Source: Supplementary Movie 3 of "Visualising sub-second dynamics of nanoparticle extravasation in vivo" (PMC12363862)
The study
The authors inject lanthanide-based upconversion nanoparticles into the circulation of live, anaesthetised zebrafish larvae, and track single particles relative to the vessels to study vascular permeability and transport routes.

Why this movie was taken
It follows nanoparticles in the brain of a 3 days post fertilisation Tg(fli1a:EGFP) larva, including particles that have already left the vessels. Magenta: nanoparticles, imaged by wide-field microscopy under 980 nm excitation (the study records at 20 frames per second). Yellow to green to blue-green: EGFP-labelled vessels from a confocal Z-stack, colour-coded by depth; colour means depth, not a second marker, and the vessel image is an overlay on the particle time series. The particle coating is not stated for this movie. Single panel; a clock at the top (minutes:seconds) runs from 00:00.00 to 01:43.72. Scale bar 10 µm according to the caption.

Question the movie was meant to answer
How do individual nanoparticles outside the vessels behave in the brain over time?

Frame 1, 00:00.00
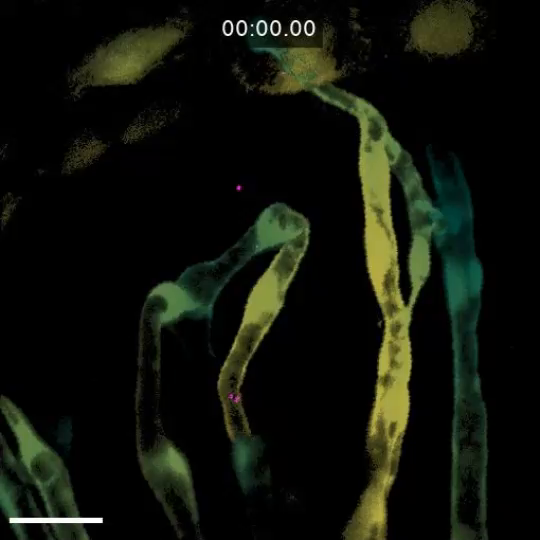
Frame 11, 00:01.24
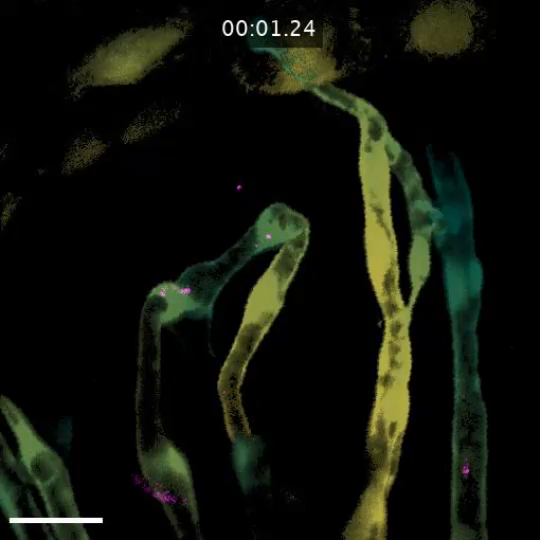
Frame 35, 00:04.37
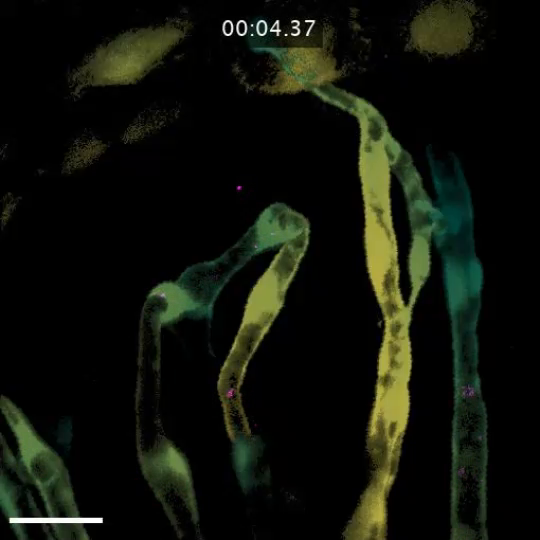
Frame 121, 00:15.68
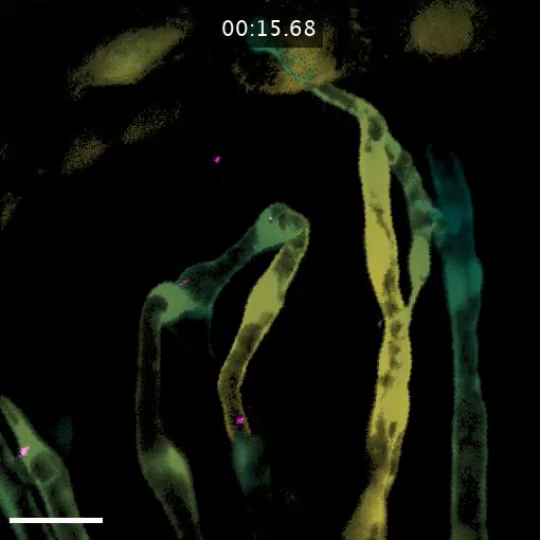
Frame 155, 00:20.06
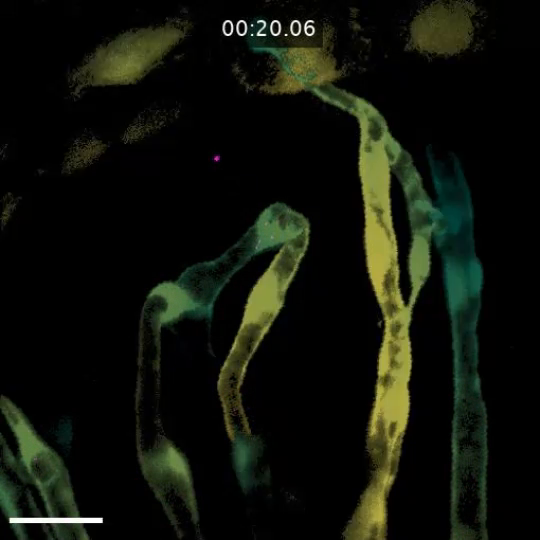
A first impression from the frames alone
Two particles appear to use successive parts of one outward route. Seen: the weaker particle goes from the outer wall to a resting place about 0.8 µm in projection from where the brighter one rested at the start. The brighter one had run outward from there at about 8 to 10 s. Together the paths form one gently curved line away from the vessel. Inference: a single process of a glial, neural or perivascular cell, or one extracellular channel, may lead from the exit site. Two particles sharing a place about 80 s apart is more than the background predicts, but n is 2 and depth is unknown.

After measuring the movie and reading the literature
Second nanoparticle stops near first one's starting spot
In a live zebrafish brain, a particle leaving a vessel appears to stop about 0.6 micrometres from where another had rested some 80 seconds before, but in this one pair no stretch of tissue was seen to be used by both, so a shared route is untested.

First, what could not be shown. No stretch of tissue was seen to be used by both particles (0 of 1 pair). Depth, later particles from the same site and the identity of any structure cannot be tested in this movie.

What is seen. At 3 dpf, a bright particle (A) is already parked in brain tissue outside the vessel hook. At 8 s it runs outward about 4 µm in a straight line, parks and creeps. A fainter particle (B) appears at the wall at 62 s, holds, and from 70 s moves outward along its own line. From 90 s a spot rests 0.63 µm from A's old place. The nearness is real in projection.

Is the second resting spot B? Probably. B is lost at 80-85 s and seen only in a few frames to 87 s. A third faint spot, C, coexists with B at 85.2 s, was moving towards the same place, and was last seen about as near to it. B's heading points at the rest; C's claim remains.

Is it one line? The headings differ by 28°. On the same points, two lines fit to 0.08 µm and one quadratic to 0.19 µm; A's line drawn back misses B's hold site by 1.27 µm. A bent path with a stopping place would fit, and so would two separate paths. A's first leg was not filmed.

How surprising? Random outward headings bring B this close in 9-15% of trials, or 2-4% with length also varied. For a pair noticed afterwards this is weak support; "more than the background predicts" is not established. No third outward run exists to support or refute it.

Artefacts. Local codec freezing repeats 9 of 44 resting detections. Drift does not explain the nearness: removing A's creep widens it to 1.4 µm, though some shared motion in y remains possible. The scale label may be twofold wrong.

Elsewhere. Movie 1's single particle shuttles along an elongated path, less clearly late in the film. Fig. 4b already draws three roughly parallel tracks from one wall region; Fig. 4f's two tracks first diverge. The text describes directed motion, not route sharing. In mouse, particles spread in perivascular space after venular crossing.

Verdict. Proximity: confirmed in projection for one pair. Single gently curved line: doubtful. Shared process or channel: untested, about one in six.

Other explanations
(1) One bent process or channel with a stopping place (about 25%). For: straight runs and pauses; near-coincidence; Movie 1's single particle shuttles along an elongated path (along SD 2.9 µm, perpendicular 0.49, n 293); the paper's directed phase 2. Against: no shared segment, bend, gap, n = 1 pair. In Movie 1 after frame 850 the elongation is weaker (1.10 against 0.45 µm), so even single-particle line-following is modest.
(2) The resting spot is not B but C or another particle entering focus (about 15%). For: C is as near to the rest as B and was drifting towards it. Against: B's heading extrapolates onto the rest.
(3) Tissue or stage motion moving one common rest place (about 5%). A-B correlation after 90 s is x 0.13, y 0.41 (n 35 independent), so some shared motion in y is possible. Treating A's creep as drift widens the offset to 1.40 µm. The vessel overlay is static and gives no reference.
(4) Different depths (remaining 5% and overlapping the main reading): wide-field projection, not excluded; spot widths (1.58 and 1.49 px) are distorted by display and compression.

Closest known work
PMC12363862 (opened; source): same experiment; directed outward motion and several tracks from one wall region are already shown in Fig. 4b.
PMC8257611 (passages opened): mouse two-photon; liposomes crossing venules then move in perivascular space, while laser-extravasated particles at capillaries stay almost still. Same: route outside the vessel shaped by local structure. Differs: species, vessel type, particle; in the passages read, no pair on one line.
PMC6726461 (passages opened): zebrafish 3 dpf tracer leakage, including two boluses from one sprout, on opposite sides. Differs: bulk dye, no particle tracks.
PMC10242443 and PMC6389722 (not opened; abstracts): extracellular-space tracking and axonal transport, leads only.
Left as new: one projected near-coincidence of rests about 80 s apart; a shared route would be new but is not shown.
Correction: the first version of this report named an identifier, PMC6689722, that came from no tool result; it is withdrawn.

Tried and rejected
Search for a third outward route over the whole movie: 205 detections outside A and B gave 15 links of 4 or more frames; most lie by another vessel at about (236-262,417-431), two are frozen codec blocks, none moves over 1 µm net. Besides C, one lies near A and one at (204,362) late. The first report based this on a listing that stopped at 49 s; now complete.
Joint fit: the earlier "three times worse" compared unlike point sets; on equal points it is 2.3 times.
Drift as the cause: not supported. Depth from spot width: unreliable.
Scale: spot sigma 1.8 px here and 2.0 px in Movie 1, whose bar has the same pixel length but is labelled 20 µm; vessels would be only about 2.5-4.3 µm wide. The 10 µm label may be twofold too small; lengths and speeds would then double, angles and chance estimates not.

